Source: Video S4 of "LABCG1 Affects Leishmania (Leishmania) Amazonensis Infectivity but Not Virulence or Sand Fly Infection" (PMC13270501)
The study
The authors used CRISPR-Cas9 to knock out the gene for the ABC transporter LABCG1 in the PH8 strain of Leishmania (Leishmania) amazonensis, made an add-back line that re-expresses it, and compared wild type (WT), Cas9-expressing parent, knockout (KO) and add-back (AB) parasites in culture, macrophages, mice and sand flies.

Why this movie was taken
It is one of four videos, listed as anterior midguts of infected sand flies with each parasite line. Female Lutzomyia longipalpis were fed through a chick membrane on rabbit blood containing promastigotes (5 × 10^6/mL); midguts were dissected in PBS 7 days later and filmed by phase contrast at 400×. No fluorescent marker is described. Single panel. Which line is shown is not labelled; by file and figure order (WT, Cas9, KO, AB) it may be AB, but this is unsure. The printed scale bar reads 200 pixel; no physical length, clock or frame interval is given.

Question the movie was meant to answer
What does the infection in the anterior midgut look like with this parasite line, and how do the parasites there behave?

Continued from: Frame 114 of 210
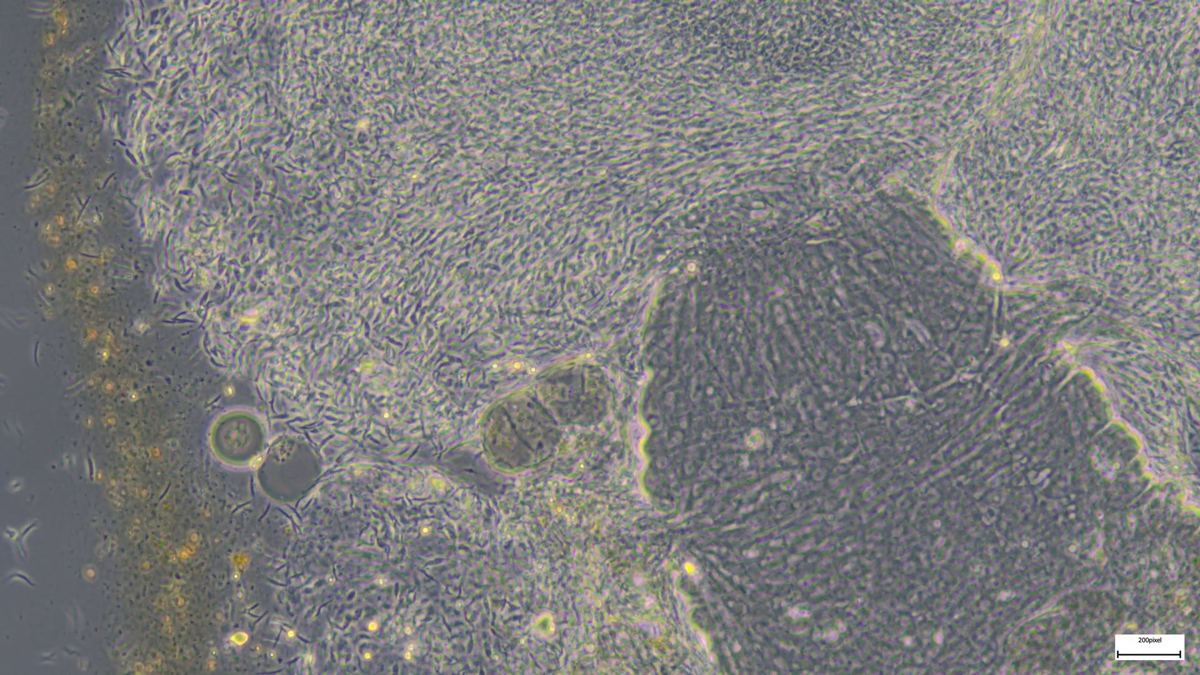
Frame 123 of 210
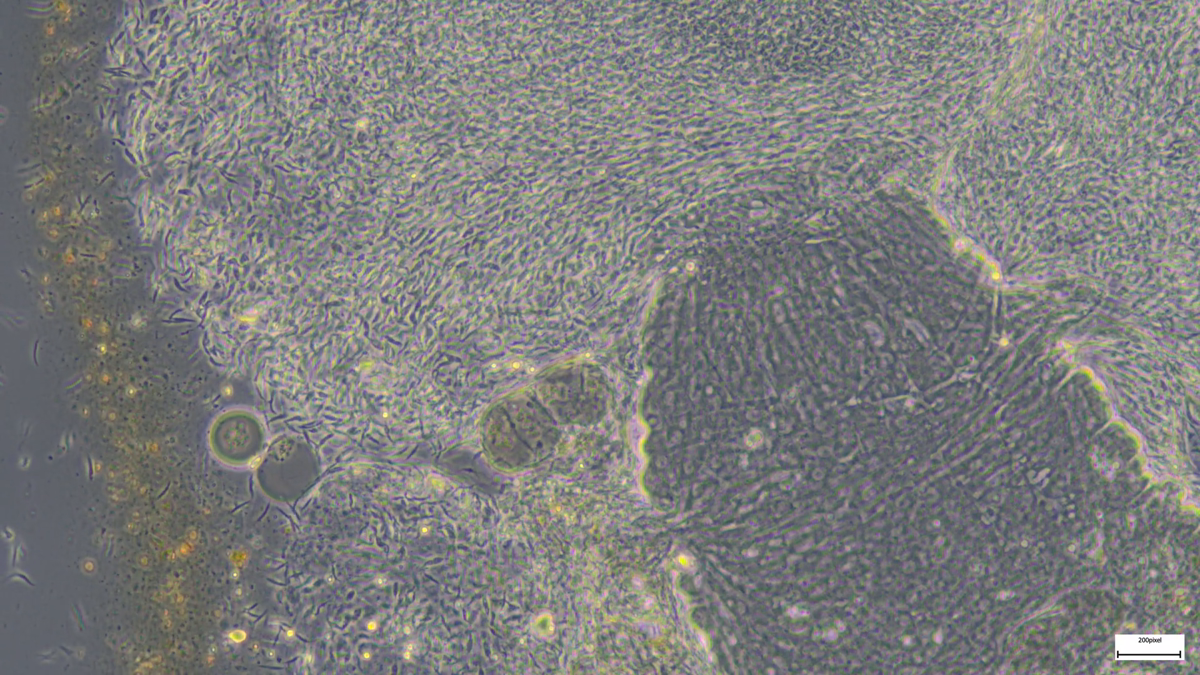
The swimming promastigote slides past the faint cell it had met, which makes their V narrow and turn upright. It travels about three-quarters of a body length against the debris drift, while the faint cell stays in place and only turns a little. The change in the pair therefore comes from one cell passing another; no tangling of flagella is needed to explain it.

The bright oval body in the outer fluid keeps moving along its curve at about the same speed as the swimmer. A faint upright cell nearer the band also travels, in the direction of the drift and about twice as fast as a particle beside it. It may be swimming with the current or lie in a faster layer.

The curved cell still holds its place. The bright point has almost reached the corner of the wall at the gap, and the wall beside it stays fixed. The packed parasites keep creeping outward in step, so the swarm spreads slowly without cells visibly rearranging.

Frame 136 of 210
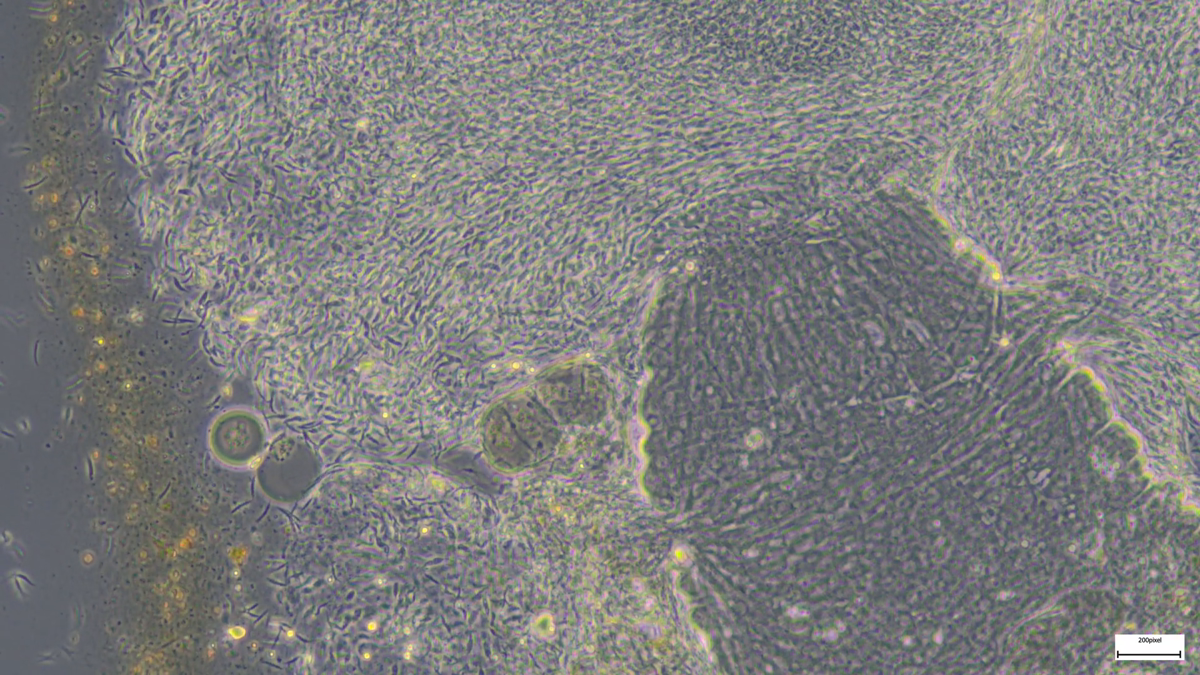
The swimming promastigote leaves the faint cell behind, crosses the bent cell by the refractile clump and emerges on its far side. The upright pair seen before breaks up because the swimmer moves on, and the new small V is the swimmer beside the bent cell. It passed this cell on its first circuit as well, again without sticking to it or shifting it.

The bright oval body farther along the outer fluid continues its arc past the anchored, swinging promastigote and begins to bend back outward. Its curve and speed resemble those of the swimmer, so it is probably another circling parasite.

Debris keeps creeping along the band, and the curved cell holds its place and posture, so it is probably stuck or inactive. The bright point advances slightly to the wall corner at the gap. On the inner side of the wall, streaks run steadily towards the opening, so they are movable gut contents, probably parasites, and not tissue folds. Outside it, packed parasites are still displaced outward.

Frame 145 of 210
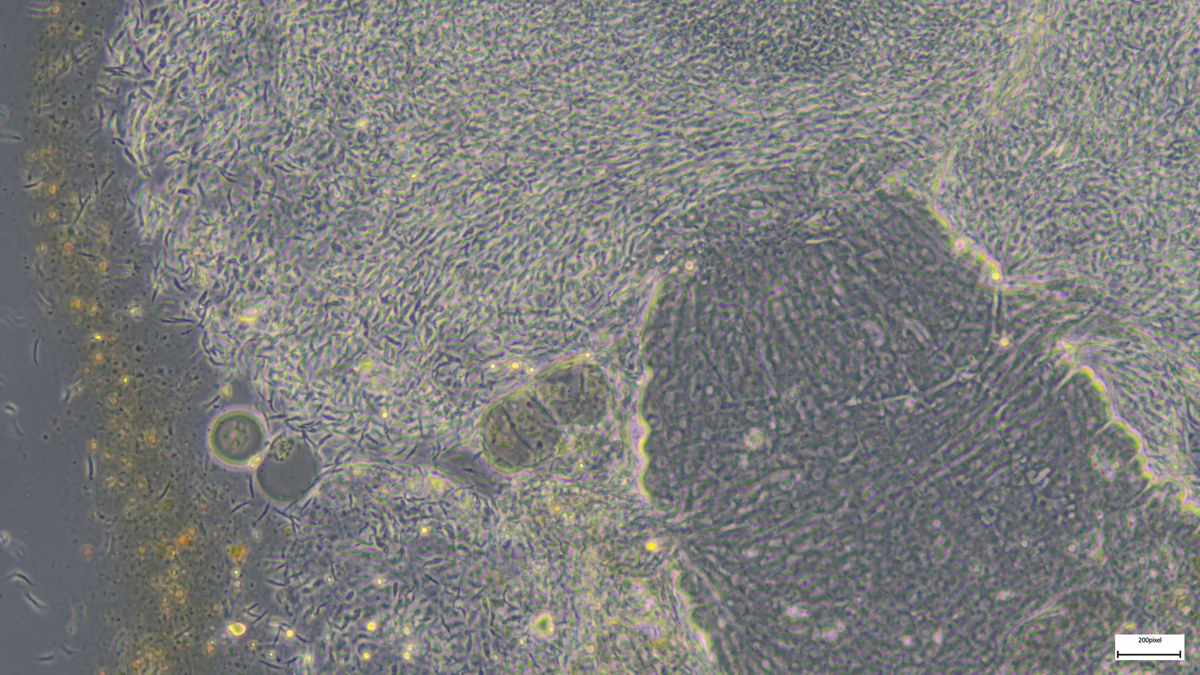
The bright body that had crept along the inner wall now leaves the gut through the gap, crossing one body length into the mass of parasites and debris outside. It first rounds the corner, stretches sideways, then continues as a compact body, at about three times its usual average speed. The scalloped wall beside it does not move, so this is a loose particle or droplet and not a point on contracting muscle. Fluid and parasites escaping through the opening probably carry it: streaks inside converge on the gap, and packed parasites just outside are pushed away from it. Gut pressure or compression under the coverslip could drive this, and beating parasites could contribute.

In the outer fluid, the swimming promastigote moves away from the bent cell, which stays where it was, so their V opens. The bright oval body curves back outward on its own arc. Debris drifts on along the band, and the curved cell stays put.

The packed promastigotes keep their alignment while they spread slowly outward.

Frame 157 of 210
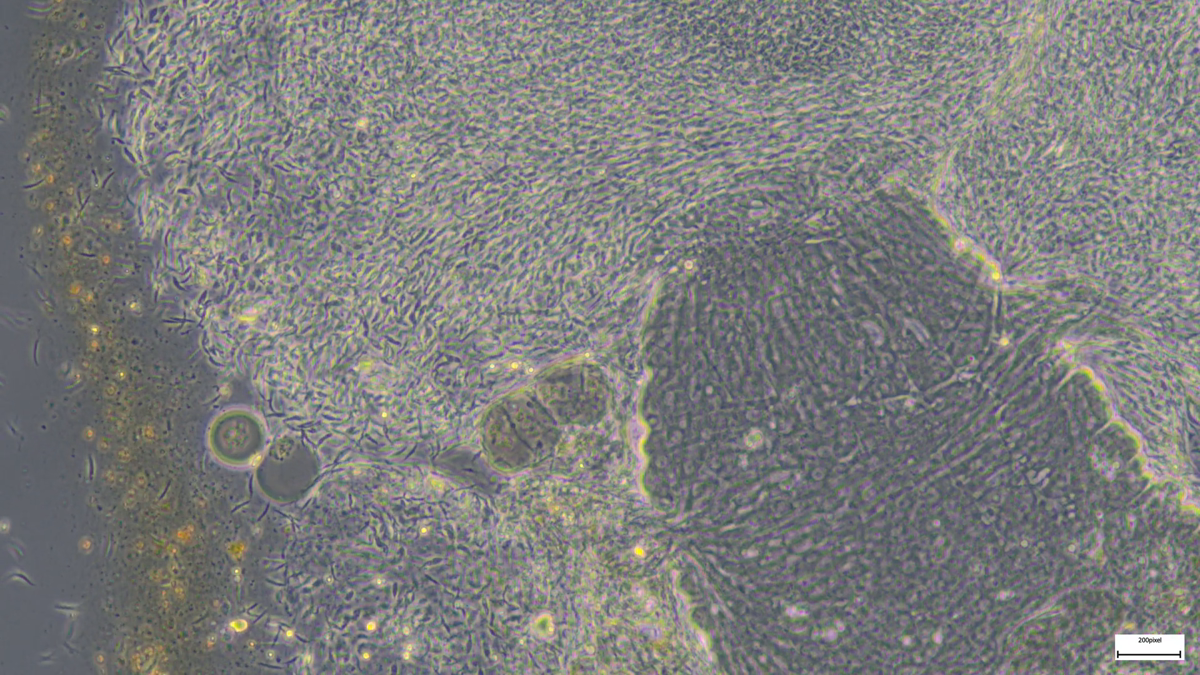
The swimming promastigote moves away from the bent cell and heads for the debris band, ending crosswise just outside it. It covers about one body length at a steady pace, as it did at the same stage of its first circuit, while the bent cell neither moves nor turns. The path lies across the debris creep and runs slightly against it, so flagellar propulsion explains it better than drift. Repeating the same curve also argues against chance swinging in the fluid.

The curved cell by the band keeps its place and posture, and the anchored promastigote farther out goes on swinging.

The loose bright body moves about half a body length farther from the wall corner into the parasites outside, more slowly than when it crossed the gap. The wall edges stay fixed, whereas the packed parasites around the body creep outward as well. Outflow would slow as it spreads from a narrow opening into a wide space, and crowded cells or gel could add resistance.

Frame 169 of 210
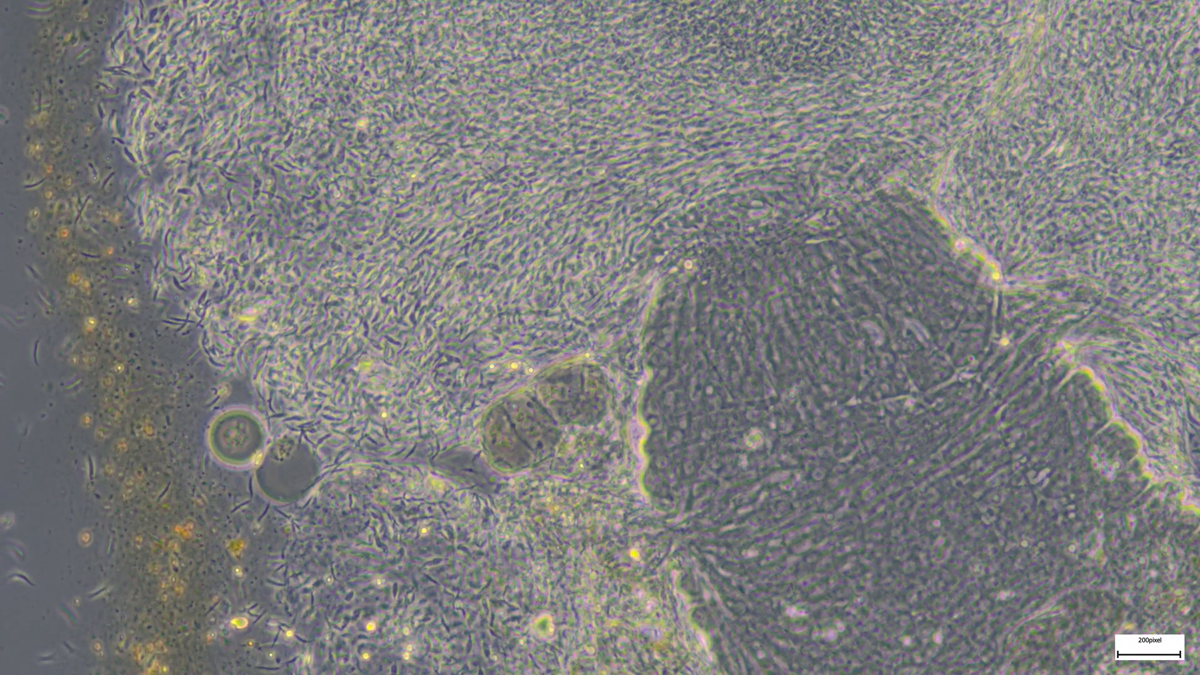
The swimming promastigote moves into the edge of the debris band, tilting from crosswise to oblique as it goes. It covers more than a body length in small, steady steps, mostly across the slow debris creep, so its own flagellum explains the motion. It followed the same bend on its first circuit, now a little deeper into the debris, so this is continued circling and gives no sign that it is steering back towards the gut.

The curved cell keeps its place and posture, and the bent cell left behind is unchanged, so motility among the loose parasites remains uneven.

The bright particle beyond the wall corner advances only slightly, while the adjoining wall stays fixed. Streaks inside the gut still run towards the gap, so outflow has not stopped; the particle may simply have reached the wider, slower region outside. The packed parasites keep their alignment and continue their slow outward creep, and the rounded bodies at the swarm's margin are otherwise unchanged.

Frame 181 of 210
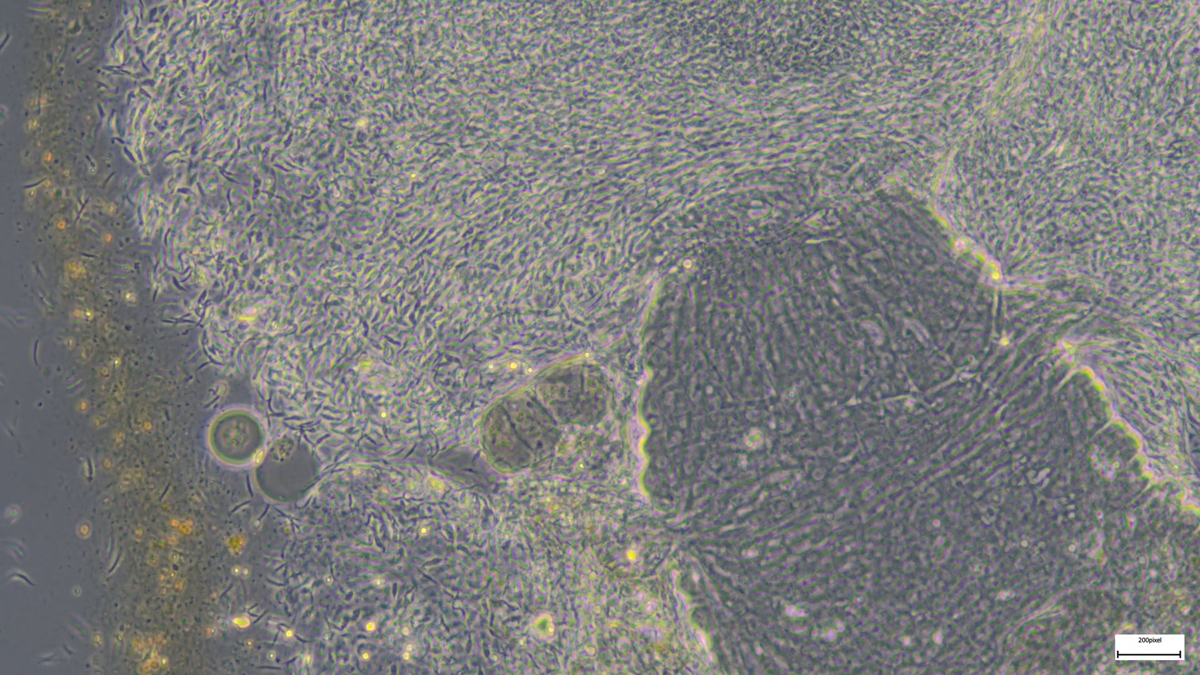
The swimming promastigote turns more upright within the outer debris band and reaches the stationary upright parasite it met on its first circuit. It now travels partly with the debris creep, but covers about a body length while the ring-shaped particle nearby moves about a quarter, so flagellar propulsion must supply most of the motion. The change of course continues the same curve and is not a new decision by the cell.

The upright neighbour, the bent cell and the curved cell all hold their places in the same fluid, so they are probably stuck or inactive. Farther out, a faint body changes angle again and again near one spot; this is the anchored promastigote, still beating.

The bright particle beyond the wall corner shifts only marginally. Behind it, streaks keep running towards the gap, and the packed parasites outside creep outward by a small fraction of a body length with their alignment kept.

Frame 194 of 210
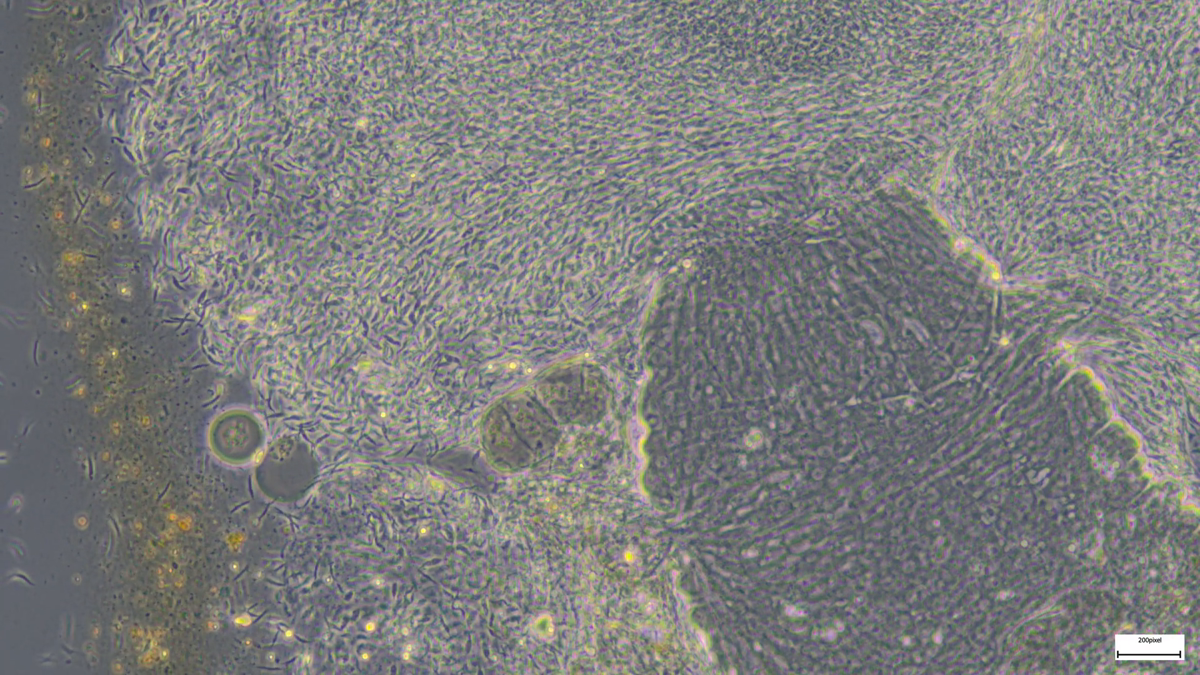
The swimming promastigote passes alongside the stationary upright parasite and continues beyond it, tilting outward at the end. For a while the two look like one pair, but only the swimmer moves, by more than a body length, and it can be followed throughout. It turned away at the same stage of its first circuit, so the circling persists.

The small oblique body in the outer fluid that keeps changing angle is the anchored promastigote swinging about its fixed end. A bright body appears beyond it at the end, too briefly to judge. Refractile debris and a rounded body creep in the usual direction, several times more slowly than the swimmer, past a curved cell that holds its place.

The bright particle beyond the wall corner shifts only marginally. The packed parasites keep their alignment and go on creeping outward from the gap while the gut wall stays fixed, so the swarm is being slowly displaced as a whole, with no sign of erosion by the drift.

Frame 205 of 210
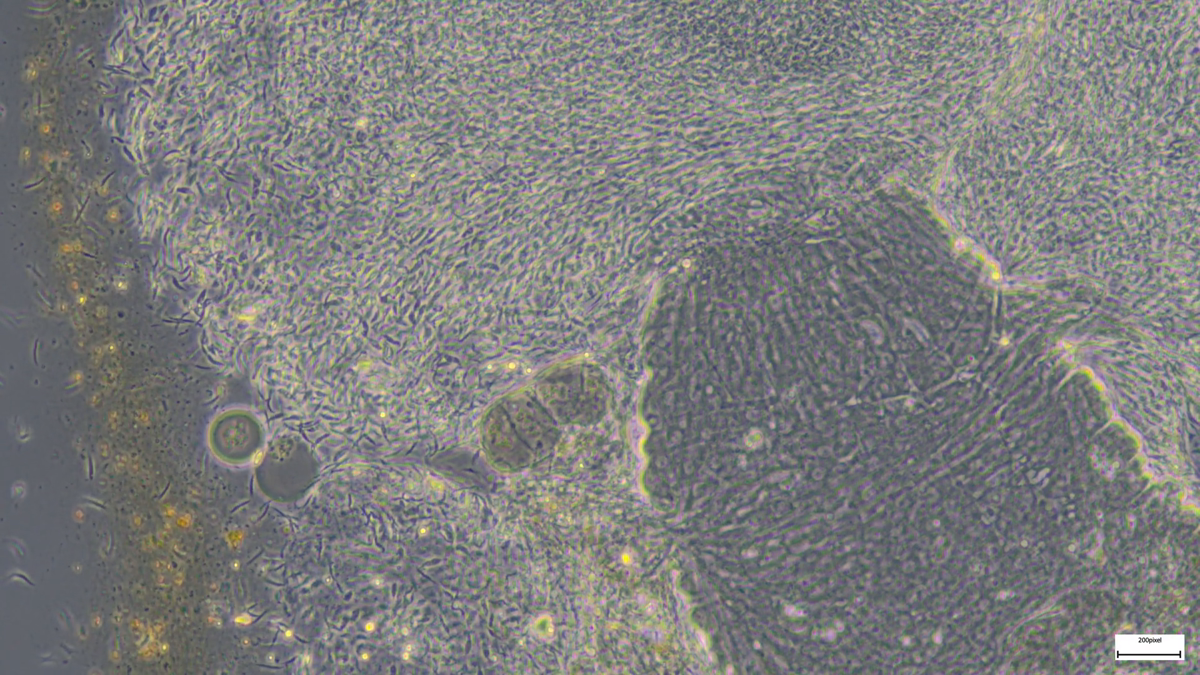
The swimming promastigote turns away from the debris band again and ends lying obliquely across the outer fluid, repeating the outward turn of its first circuit. It moves more than a body length and partly across the drift, so propulsion is still its own.

Farther out, a bright body enters and curves towards the band at about the swimmer's speed, more than twice that of a rounded particle nearby. Similar bodies have followed such arcs here before, so it is probably a circling promastigote, not something carried by the flow. The slender body beside it does not travel with it: that is the anchored cell, still swinging about one end.

The curved cell holds its place and posture. The bright particle beyond the wall corner barely moves, and the packed parasites creep outward a little more with their alignment intact. The dense infection therefore persists while parasites slowly spread from the opened gut. Without a labelled line or a matched comparison, this cannot show what LABCG1 contributes.

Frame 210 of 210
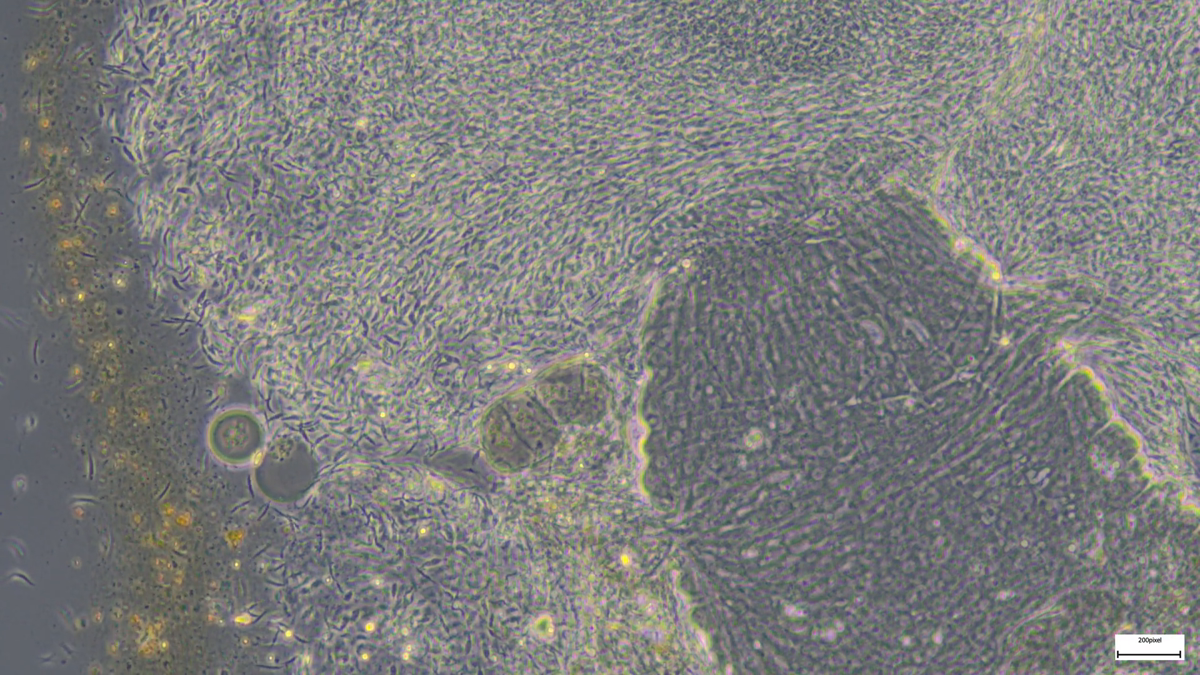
The swimming promastigote has almost finished its second circuit as the movie ends, lying crosswise in the outer fluid as it did at the start. This loop is slightly wider and lies farther along the drift and nearer the debris band, as a self-propelled cell nudged by weak flow would show. The bright oval body nearby keeps curving, the anchored cell keeps swinging, and the curved cell never moves.

The packed promastigotes remain dense and aligned, with hardly any further shift in this short interval. Over the whole movie, however, they have crept outward: by about half to three-quarters of a body length just outside the gap, less farther away and about a sixth near the swarm's edge, while the gut wall stayed fixed. Outflow from the opened gut probably pushes them.

This line thus maintains a heavy infection seven days after feeding and contains motile parasites, although few free cells here swim. Crowding, gel or attachment could hold the rest, but the movie cannot separate these, nor show whether the cells are infective or what LABCG1 contributes.

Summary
By day 7, this Leishmania amazonensis line has established a dense promastigote population in the sand fly's anterior midgut. From other work, promastigotes escape the digested blood, multiply and migrate forward by flagellar swimming, while secreted gel and attachment help hold them there (PMC2675784). Here, packed cells align in bands around a darker, scalloped structure, probably gut. Streaks inside it run towards a gap in the wall, and the packed parasites outside creep away from it from frame 1 to 210: about half to three-quarters of a body length near the gap, a sixth near the swarm's edge. The wall stays fixed. A bright body slides along the inner wall, passes through the gap by frame 145 and then slows, so it is probably a particle or droplet carried by outflow.

At the margin, one promastigote swims in circles about three to four body lengths across. It completes one loop by frame 103 and nearly another by 210, at about a tenth of a body length per frame, against and across a weak, steady drift of debris. It passes several stationary cells without sticking to them. Another cell swings about a fixed end throughout. The movie gives no clock, so true speeds are unknown.

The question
The movie answers the question partly. The infection looks heavy: promastigotes fill most of the field in and around the opened gut in every frame. Behaviour is mixed. The dense cells are slowly displaced outward as a body, and whether their own flagella contribute cannot be resolved. Among the few free cells, at least one swims persistently (frames 1–210), one or more others probably circle at the field edge (frames 42–66, 108–150 and 194–210), one beats while held, and several never move. Gel, wall attachment and metacyclic forms cannot be identified. The three companion movies also show dense, aligned parasites, and two of them show many more free swimmers. With one gut per movie, unlabelled lines and no frame interval, this cannot show whether LABCG1 affects colonization or motility.

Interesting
The aligned bands bend towards the opening in the wall, and parasites outside it are pushed away, so dissection outflow may order them; crowded rods could also align by contact. The outward creep is measured, its cause a guess. Filming intact guts, or changing coverslip pressure, would test it.

The swimmer repeats nearly the same circle, always turning the same way. L. mexicana procyclics swim along corkscrews with a gently curving axis, and metacyclics make straight runs with sharp turns (PMC8238501), so a flat circle may reflect a bent body, an uneven beat or nearby glass. I am confident of the circling, not of its cause. High-speed tracking of many cells, near and far from the glass, with stage markers, would test it.

Neighbouring loose cells swim, swing in place or stay still. This could reflect developmental form, flagellar attachment, damage or sticking to glass. Viability and stage markers on non-stick glass would separate these.

